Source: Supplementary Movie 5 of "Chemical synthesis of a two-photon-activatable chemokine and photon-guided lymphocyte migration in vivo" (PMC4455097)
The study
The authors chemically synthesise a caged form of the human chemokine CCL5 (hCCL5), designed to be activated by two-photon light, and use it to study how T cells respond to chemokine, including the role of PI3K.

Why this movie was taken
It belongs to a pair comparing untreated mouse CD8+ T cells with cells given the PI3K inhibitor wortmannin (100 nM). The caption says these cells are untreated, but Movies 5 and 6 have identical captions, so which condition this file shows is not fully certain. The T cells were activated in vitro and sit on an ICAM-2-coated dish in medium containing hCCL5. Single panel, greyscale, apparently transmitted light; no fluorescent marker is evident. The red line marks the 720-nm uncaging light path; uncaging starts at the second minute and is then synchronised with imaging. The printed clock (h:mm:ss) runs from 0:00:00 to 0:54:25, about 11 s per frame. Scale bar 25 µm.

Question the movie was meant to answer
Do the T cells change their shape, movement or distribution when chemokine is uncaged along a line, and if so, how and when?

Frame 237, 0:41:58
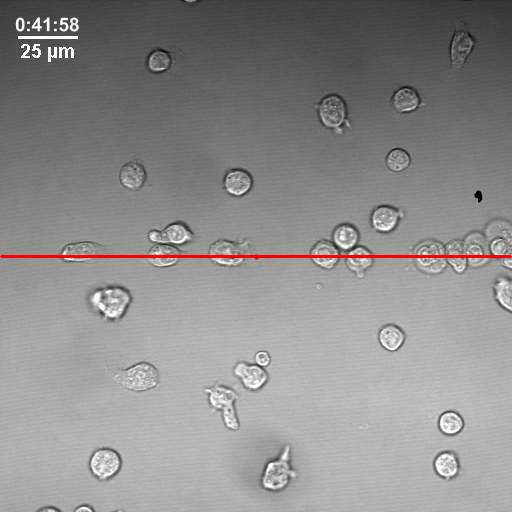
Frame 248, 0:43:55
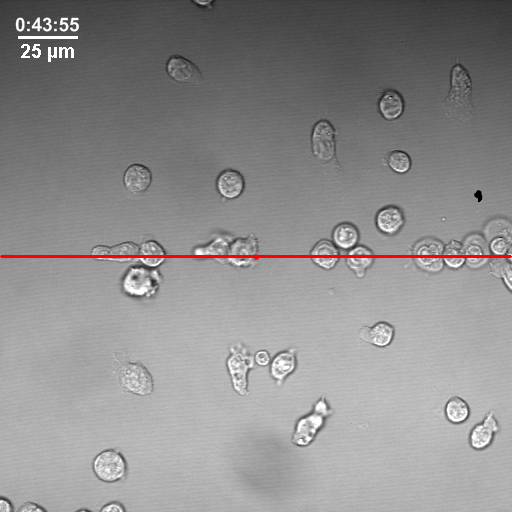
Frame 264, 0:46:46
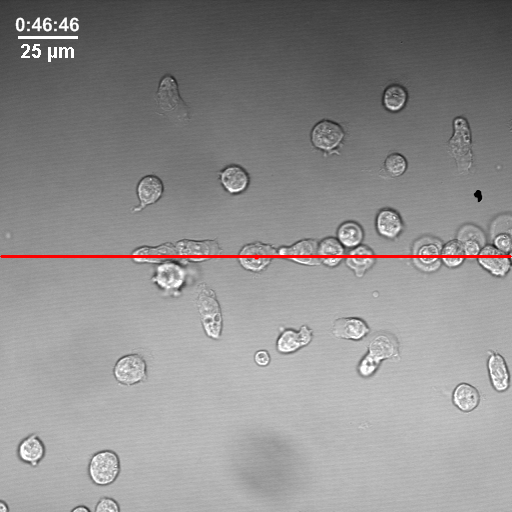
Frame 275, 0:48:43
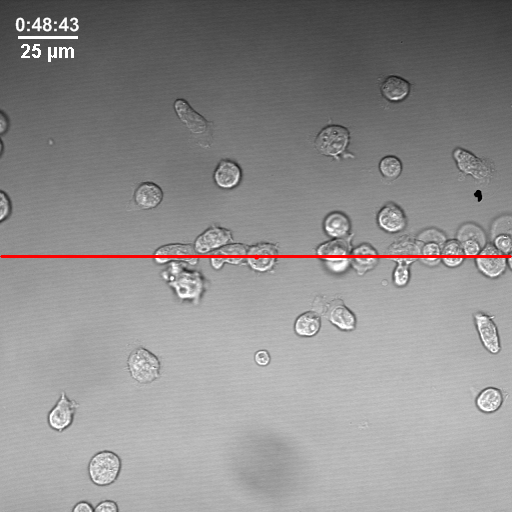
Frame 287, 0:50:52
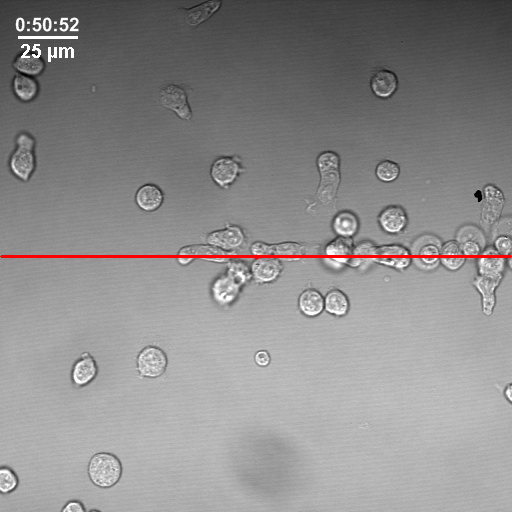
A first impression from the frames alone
Late in the movie the line crawlers stop shuttling and travel together one way, toward the crowd of damaged cells. Seen: the trailing end of the row moves steadily toward the dense cluster, by about 45-50 µm in about 11 min. Several crawlers move the same way, and the part of the line they leave stays empty to the end. Nearby round cells just above do not shift with them, and a small stuck body below the line never moves, so stage shift cannot explain it. A uniform line source should not give a one-way bias along itself. Inference: the crowd or its dying cells may add a second attractant, chemokine may be unevenly distributed along the line, or contact may line up polarity as in a convoy. Only a few cells are involved.

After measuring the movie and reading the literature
Cells drift right, perhaps toward stronger laser light
T cells on the chemokine-releasing line do move together toward one end late in the movie, but the same image side wins in 3 of 3 dish movies with a light pattern, so an uneven laser dose, which nobody measured, is a likelier cause than a signal from the crowd.

The test that would settle the cause, a measured laser profile or a mirrored line, cannot be run on these files. What follows separates what is seen from what is inferred.

Seen: late in the movie the row of T cells on the left of the light line travels right. Its rear advances 56 µm in 11 min, about 5 µm/min, with almost no backward steps, and debris shows no stage drift. Only about 4-5 cells are involved.

The event is not a late switch by several shuttling cells. The line kymograph shows one main shuttler, at the far left. Another cell crept right from frame 145, about 16 min before the stated onset. From frame 120, 43 flow tiles in the middle-left stretch point right and none left, but the far left was still mixed until about frame 180.

The same image side wins in 3 of 3 dish recordings with patterned light. In Movie 6, 84 tiles point right and 13 left in the middle-left stretch. In the heart movie 99 of 123 moving paths go right, and the first lower-right cells climb while the right flank is still empty. A crowd cannot explain those first moves. There are exceptions: the far left of Movie 6 runs left in two periods, as do two quadrants of the heart in its last quarter.

dsRed fading is a rough dose readout. Over 5.9 min, 50 of 68 right-side paths lost more than half their red, against 24 of 78 on the left. However, the difference lies wholly in the upper right (46 of 50); the lower right (4 of 18) resembles the left. Hand-followed lower cells overlapped, and an earlier automated comparison found nothing. Blistered residents sit at the right end in the main movie.

Inferred, at about 60%: effective uncaging light is stronger on the right, through power, focal tilt or dwell, so active CCL5 rises that way. The first reader listed this option. Attractants from the crowd, as in T-cell swarming (PMC7669268), remain possible as a late addition; Movie 6 off-line cells drifting right fit either view. Contact between cells and chance are less likely but not excluded.

Figs 2b and 3a show the right-sided crowds without comment in the passages read; Fig. 4 and Supplementary Fig. 8 do not address them. Fig. 3a also labels the matching row wortmannin, so the caption "untreated" is probably wrong for this file. As biology, interest is low.

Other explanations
1. Crowd or dying cells as second attractant (about 20%, or added late). For: motion is toward the crowd; Movie 6 off-line cells at x<300 drift right at 5.9 µm/min (2.8-8.9) in frames 120-220, which also fits a dose gradient; T cells can recruit each other (PMC7669268). Against: heart cells move right before a crowd there; Movie 6 frames 12-60, with few residents, already 13 right/4 left. Needs antagonists or relocated dead cells: untested.
2. Convoy or blocked retreat (about 10%). For: late cells touch; the shuttler reverses on meeting a cell near frame 149, 1 event. Against: 1 cell moved one way largely alone.
3. Chance with few cells (about 7%): 3 recordings, no independent replicates.
4. Self-made gradient by CCL5 uptake (about 3%): untested.
5. Stage drift: excluded. Bulk flow: not supported by off-line tracks in the main movie.

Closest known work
PMC4455097 (source, opened): same movies; reports accumulation toward the light path. Left over: the sided bias along the path.
PMC7669268 (opened, passages), nearest biology: cytotoxic T cells swarm by CCL3/CCL4. Same: T cells converge on T-cell-rich sites. Differs: cognate target engagement, 3D matrix, no light.
PMC4422560 (opened, passages), nearest method: light-uncaged fMLF gradients calibrated with caged fluorescein. Differs: neutrophil-like cells, measured gradient.
PMC7066204 (opened, passages): model of self-generated gradients making waves. Differs: attractant breakdown, not shown here.
Five searches found no report of one-way travel along an uncaging line. What is left as new is a likely technical asymmetry.

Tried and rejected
Stage drift rejected; first drift patches were misplaced and discarded. On-line segmentation tracks too few (0-7 per group), so kymograph flow was used. Link-based fading gave no left-right difference but suffers from saturation and loss of faded cells; ten hand-anchored paths (I and J unusable) were mixed; automatic seeding then showed a strong difference only in the upper right. An abrupt late switch is rejected as worded.

